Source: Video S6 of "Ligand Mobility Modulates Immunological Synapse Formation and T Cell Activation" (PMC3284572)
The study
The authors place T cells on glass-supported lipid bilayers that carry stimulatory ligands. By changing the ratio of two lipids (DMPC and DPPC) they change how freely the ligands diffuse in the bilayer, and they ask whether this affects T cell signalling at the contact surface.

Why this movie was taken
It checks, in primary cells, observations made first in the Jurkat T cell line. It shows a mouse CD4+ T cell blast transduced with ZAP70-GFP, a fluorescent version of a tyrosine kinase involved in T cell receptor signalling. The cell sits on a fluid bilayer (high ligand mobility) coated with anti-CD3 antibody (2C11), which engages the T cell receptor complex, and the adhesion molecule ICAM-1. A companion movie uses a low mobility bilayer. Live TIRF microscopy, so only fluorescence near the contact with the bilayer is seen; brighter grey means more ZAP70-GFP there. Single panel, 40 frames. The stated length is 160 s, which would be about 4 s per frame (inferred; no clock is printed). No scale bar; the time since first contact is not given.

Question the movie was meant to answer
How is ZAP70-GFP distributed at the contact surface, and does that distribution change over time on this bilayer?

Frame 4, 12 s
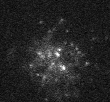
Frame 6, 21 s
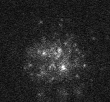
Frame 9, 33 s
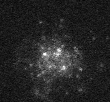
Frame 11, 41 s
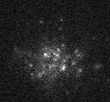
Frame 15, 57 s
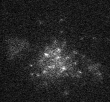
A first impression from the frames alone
A moving ZAP70 spot follows the line of an earlier membrane streak whose outer end stays fixed. At 8-12 s a narrow streak runs from the main contact toward one of the fixed upper spots. A small spot then appears just inside that fixed spot and travels almost straight to the assembly over most of the movie, apparently in steps: advance to about 49 s, pause, move near 57-62 s, pause, move again around 82-86 s. The fixed spot stays put. This geometry suggests a retraction fibre or thin tether anchored at its tip, with kinase-bearing material drawn along it, possibly into signalling-active membrane well outside the visible footprint. The tether is inferred; most frames do not show it.

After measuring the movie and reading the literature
An ordinary kinase cluster moves inward in steps
In one activated T cell a small cluster of the kinase ZAP70 really moves inward in steps from beside a fixed spot, but it does not follow the earlier streak and no tether can be detected, so it is best read as the normal inward transport of signalling clusters that the paper already reports.

When a T cell settles on a fluid bilayer carrying anti-CD3, ZAP70 gathers in small clusters that move to the middle of the contact. The question was whether one outlying spot instead rides a tether along an earlier streak. No membrane or actin was imaged, so neither tether nor driving force can be tested directly.

The spot is real: one spot, one cell. Fitted in 30 frames, it moves 18 px in 31 frames while its upper neighbour stays within about 0.2 px, and a kymograph shows a single diagonal. It moves in steps, runs of 1.4-2.1 px per frame between pauses, at the times the first reader gave. Its identity across frame 22 is probable only; an automatic tracker broke there.

The geometry behind the tether does not hold. The streak is broad, leans 37 degrees and is mostly gone by frames 5-6; the spot moves 3 degrees from vertical, straight at the assembly. They share only the outer end. A line between the spots has contrast 0.13 +/- 0.35 grey, whereas an injected 2-grey line is recovered at 1.5 +/- 0.37. The path also lies inside area swept by faint membrane-like patches.

Nor is the spot exceptional. Leaving out its own two track pieces, 14 of 23 persistent off-centre tracks in this movie move inward, none outward, though many start nearer the assembly. Uneven speed is general: all 8 other inward tracks tested depart from constant speed, with the caution that crowding inflates this. In the fluid Jurkat movie 48 of 87 peripheral tracks move inward; on low-mobility bilayers 2 of 36 and 0 of 25 do. The authors report and plot this transport in Figs 3 and 4, and actin contraction on fluid bilayers in Fig. 5. Published work attributes such motion to actin flow with frictional coupling (PMC2912367); applying that here is inference.

The tether reading survives only narrowly. In Video S2, thin ZAP70-positive fibres radiate late in contraction, and one cluster ran inward along a line where a fibre is visible afterwards. But its contrast, 2.3, compares with null lines from -1.6 to 1.7, and the fibre is not shown to have guided the cluster. A fibre equally bright relative to its spot should have been detectable in S6 and was not; a dim one is not excluded.

I conclude that the observation is partly confirmed, the streak-following and tether are not supported, and the motion is ordinary centripetal microcluster transport (about 80%).

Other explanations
1. Retraction fibre or tether anchored at the fixed spot (about 10%). For: spot first resolves about 4 px from the fixed one; in S2 one cluster sits at (103,54) for about 46 frames, then runs to about (87,66) at f47-59, and a faint fibre is visible on that line afterwards. Against: no line in S6 above about 1 grey; an S2-like fibre (2.3 grey beside a moving spot of 14-18, about 14%) would give about 4. Against the S2 comparison itself: parallel null lines there range -1.6 to 1.7, so 2.3 is only modestly above spatial background and its SEM of 0.15 overstates certainty; the fibre is clearer by eye than by this measure. S2 is Jurkat. A dim fibre, or one above the TIRF field, is not excluded.
2. Successive unrelated spots (about 7%): frame 22 and the broken automatic track are for; the kymograph and close positions are against.
3. Vesicle or microtubule-motor transport (about 3%): stop-go motion fits; no marker.
4. Drift, repeated frames or display (<1%): excluded by fixed spots and frame differences.
The fixed spots may be immobile clusters or debris; they dim (59 to 43 and 65 to 44 grey), which does not decide.

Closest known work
Nearest: PMC3284572 (source; passages and Figs 3, 4, 5, S4 opened). Same: inward ZAP70 microcluster transport in this preparation. Left over: the stop-go record of one cluster, not described in the passages I read. PMC2912367 (opened): actin retrograde flow drives TCR clusters inward with dissipative, frictional coupling, which could permit uneven speed; Jurkat, patterned barriers. PMC5778112 (opened): actin flow 85-95 nm/s in Jurkat lamellipodia; ICAM-1 slows it in primary cells; actin, not ZAP70, and immobile or mobile ligands. PMC2518865 (opened): bound particles move inward along filopodia and retraction fibres at actin-flow speed, with interruptions; the general form of the tether reading, in HeLa and HaCaT cells. PMC12936205 (abstract only): most microclusters move inward, some outward with actin waves; no outward tracks here.

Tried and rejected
Line average between the spots: no tether, with injection control. Line below the spot: negative but confounded by the bright assembly. W fixed spot in S2: direction of best contrast changes with time, inconclusive. Null lines for the S2 fibre: weaken it. Line position in S2 was already bright before the cluster moved (15.5 and 7.9 grey), as expected under a spread cell, so the late fibre is not shown to have guided the run. Step test on other clusters: steps are general, not special. Matching S6 to Fig. 4A by eye: inconclusive.

